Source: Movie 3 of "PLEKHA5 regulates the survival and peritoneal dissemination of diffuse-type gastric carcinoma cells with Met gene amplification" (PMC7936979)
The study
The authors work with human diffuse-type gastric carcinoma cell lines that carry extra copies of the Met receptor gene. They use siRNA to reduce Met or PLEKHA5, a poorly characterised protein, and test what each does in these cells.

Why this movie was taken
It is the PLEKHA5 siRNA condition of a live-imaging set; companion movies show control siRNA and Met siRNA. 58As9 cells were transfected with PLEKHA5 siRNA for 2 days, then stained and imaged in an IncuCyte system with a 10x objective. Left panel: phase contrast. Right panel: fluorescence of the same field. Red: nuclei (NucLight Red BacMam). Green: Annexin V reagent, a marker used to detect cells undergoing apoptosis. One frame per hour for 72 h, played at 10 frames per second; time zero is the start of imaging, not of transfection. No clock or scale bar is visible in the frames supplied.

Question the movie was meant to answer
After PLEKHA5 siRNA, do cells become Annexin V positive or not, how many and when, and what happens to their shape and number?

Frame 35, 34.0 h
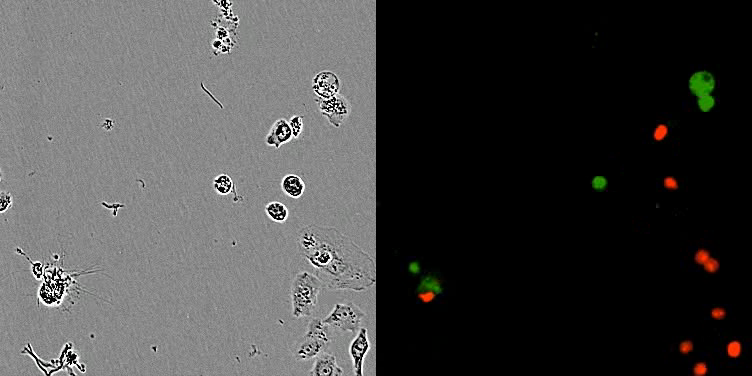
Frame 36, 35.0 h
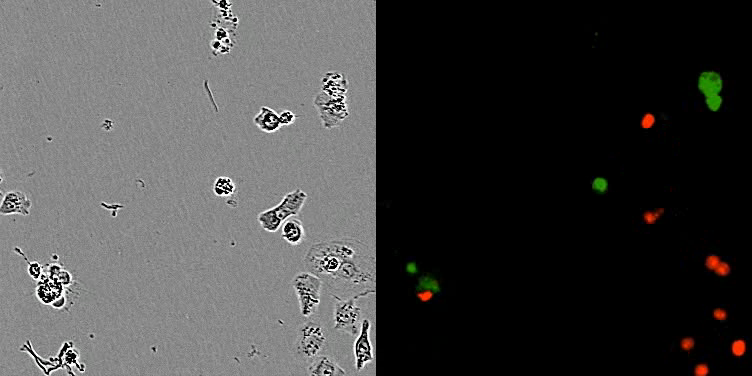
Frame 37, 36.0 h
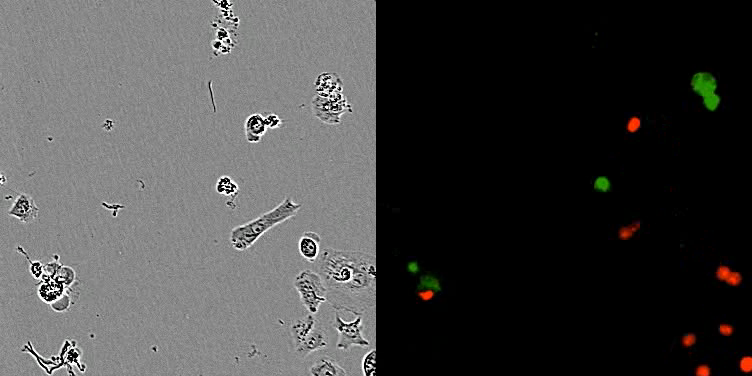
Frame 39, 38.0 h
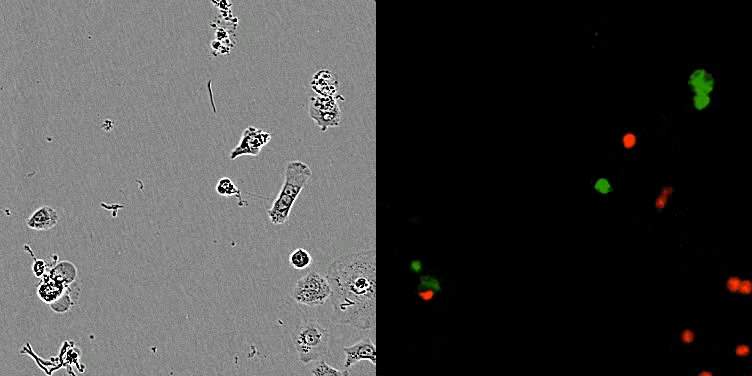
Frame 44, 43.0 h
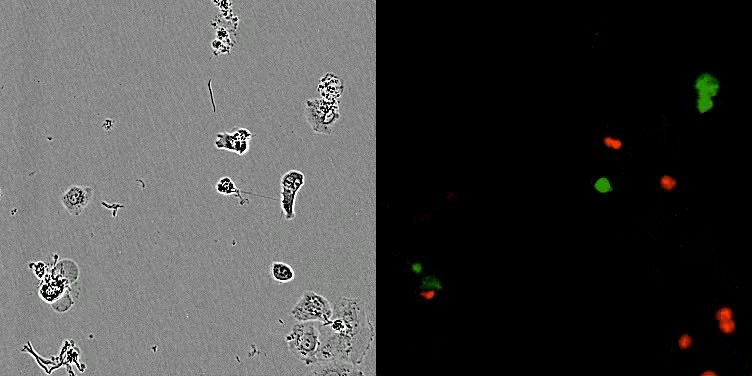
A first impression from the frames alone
A corpse is picked up, carried through a carrier's division, inherited by one daughter, then handed to another cell. Seen: the granular, Annexin V-faded corpse leaves its long-held place at 33-34 h and travels with the brightly labelled cell. It persists through that cell's division at 40-45 h and goes to one daughter. At 56-58 h it joins the vacuolated cell, and a granular lobe re-emerges beside that cell from about 69 h. Known: non-professional phagocytes, including carcinoma cells, can bind and engulf apoptotic neighbours. Inference: serial transfer fits surface tethering better than complete engulfment, and would mean remains pass through several living cells. It also shows that carrying a corpse does not block mitosis.

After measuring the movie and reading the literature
Dead cell carried, inherited at division, handed on
In one culture of stomach cancer cells, a dead cell that had lain still for over 30 hours was picked up by a living cell, stayed with it through division, went to one of the two daughters, and about 12 hours later was passed to a different living cell; the full chain was seen once, and its separate steps were seen again in a second movie.

Limits first. The full chain was seen once, in 1 of 4 moved corpses in this movie. Inside versus outside cannot be tested in widefield phase, and my attempts to segment the corpse while attached failed, so contact and handover are judged by eye from enlarged frames.

Within those limits the first reader was right. A small corpse, Annexin V positive at the start, lies still for 32 h while its label fades. At 33-34 h a brightly labelled living cell crosses it and it leaves with that cell. At 40 h the carrier is rounded for mitosis with the corpse beside it as a separate haloed body. Two nuclei follow, each with about half the red signal, and one daughter keeps the corpse for some twelve hours. At 56 h it lies against both the daughter and a vacuolated cell; at 57 h it is on the vacuolated cell and the daughter has left. No free corpse is found nearby over the next hours by a mask that does outline the resting corpse. The end is weaker: the recipient was already granular before the handover, so the lobe at 69-72 h is probably, not certainly, the same body.

The steps recur. In the same field the sister cell carries another, green corpse for about 22 h and a third cell moves two more. In the Met siRNA movie one carrier divides and one daughter keeps the corpse, and two Annexin V-labelled corpses change living neighbour, one less securely. A third corpse-bearing cell there rounds, but its division is unresolved. That movie's phase panel contains repeated frames, so its distances rest on fluorescence, which has none; the main movie has none in either panel. The control has too few corpses to compare.

The best explanation is adhesion with partial or reversible uptake by non-professional phagocytes. The cause and molecules are untested. Fading of Annexin V is no help, since uncarried bodies fade too. Carrying a corpse did not prevent division in two resolved cases, which is expected because dead cells are known inside mitotic non-professional phagocytes. A single object must go to one daughter, so no sorting is implied.

The source paper uses the movie to show apoptosis; Fig. 3C samples this field every 24 h and the passages read do not mention carrying. Nearest relatives are dead-cell uptake in mitosis, astrocytes gathering corpses and passing on tau. What is left as new is one corpse followed through division and on to another carcinoma cell. Confocal imaging of prelabelled corpses would decide.

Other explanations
(1) Full engulfment then expulsion and re-uptake: about 15%. Against: separate haloed outline at f41, f55-56. After f59, engulfed and lying on top cannot be told apart. (2) Corpse floated away and the f70 lobe belongs to the vacuolated cell (the reader's refuter): about 15%, last step only. For: recipient granular at f56-57. Against: attachment at f58, no free body found f57-61, lobe has no Annexin. (3) Flow or stage movement: rejected, fixed debris stays. (4) The corpse is a living cell: under 3%; Annexin V positive at f1, no red nucleus, still for 32 h. (5) Repeated frames: excluded in Movie 3, present in Movie 2 phase. (6) PLEKHA5 effect: unsupported; seen also with Met siRNA, control uninformative.

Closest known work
Nearest: PMC7864402 (opened in part): normal human cells take in dead cells of their own type in all cycle phases including mitosis. Same: dead cell with a mitotic non-professional phagocyte. New here: the same corpse followed through division and then to another cell, in carcinoma cells. PMC3312890 (opened in part): astrocyte processes adhere to corpses, gather and engulf them; no handover or division in passages read. PMC10276914 (opened in part): astrocytes that ingest dead neurons pass tau aggregates to neighbours; small ingested cargo, not whole corpses. PMC6746390 (opened in part): neutrophils pass spores to macrophages through tethered contact; leukocytes and spores. PMC2535564 (opened in part): ingested yeast or beads go to one or both macrophage daughters, beads by chance. PMC6796833 (opened in part): NIH3T3 cells engulf dead peers; no handover found. PMC5505699 (opened in part): mitotic cells enter living epithelial and cancer cells; live cargo, and hosts are more often multinucleated.

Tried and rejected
Fixed-window granularity of the vacuolated cell: window slipped off the cell, not used. Automatic size of the attached corpse and late lobe: merged with the carrier or fragmented. Edge-gap measurement: returned 1.0 everywhere because of the watershed lines, so uninformative. Annexin fading as proof of engulfment: rejected, uncarried bodies fade too. Corpse positions after f34 are hand-guided and some snap to the carrier; only f41 is quoted. Movie 2 phase frames around the division are partly repeated, so phase timing there is not used. Active sorting to one daughter and PLEKHA5 dependence: not supported.

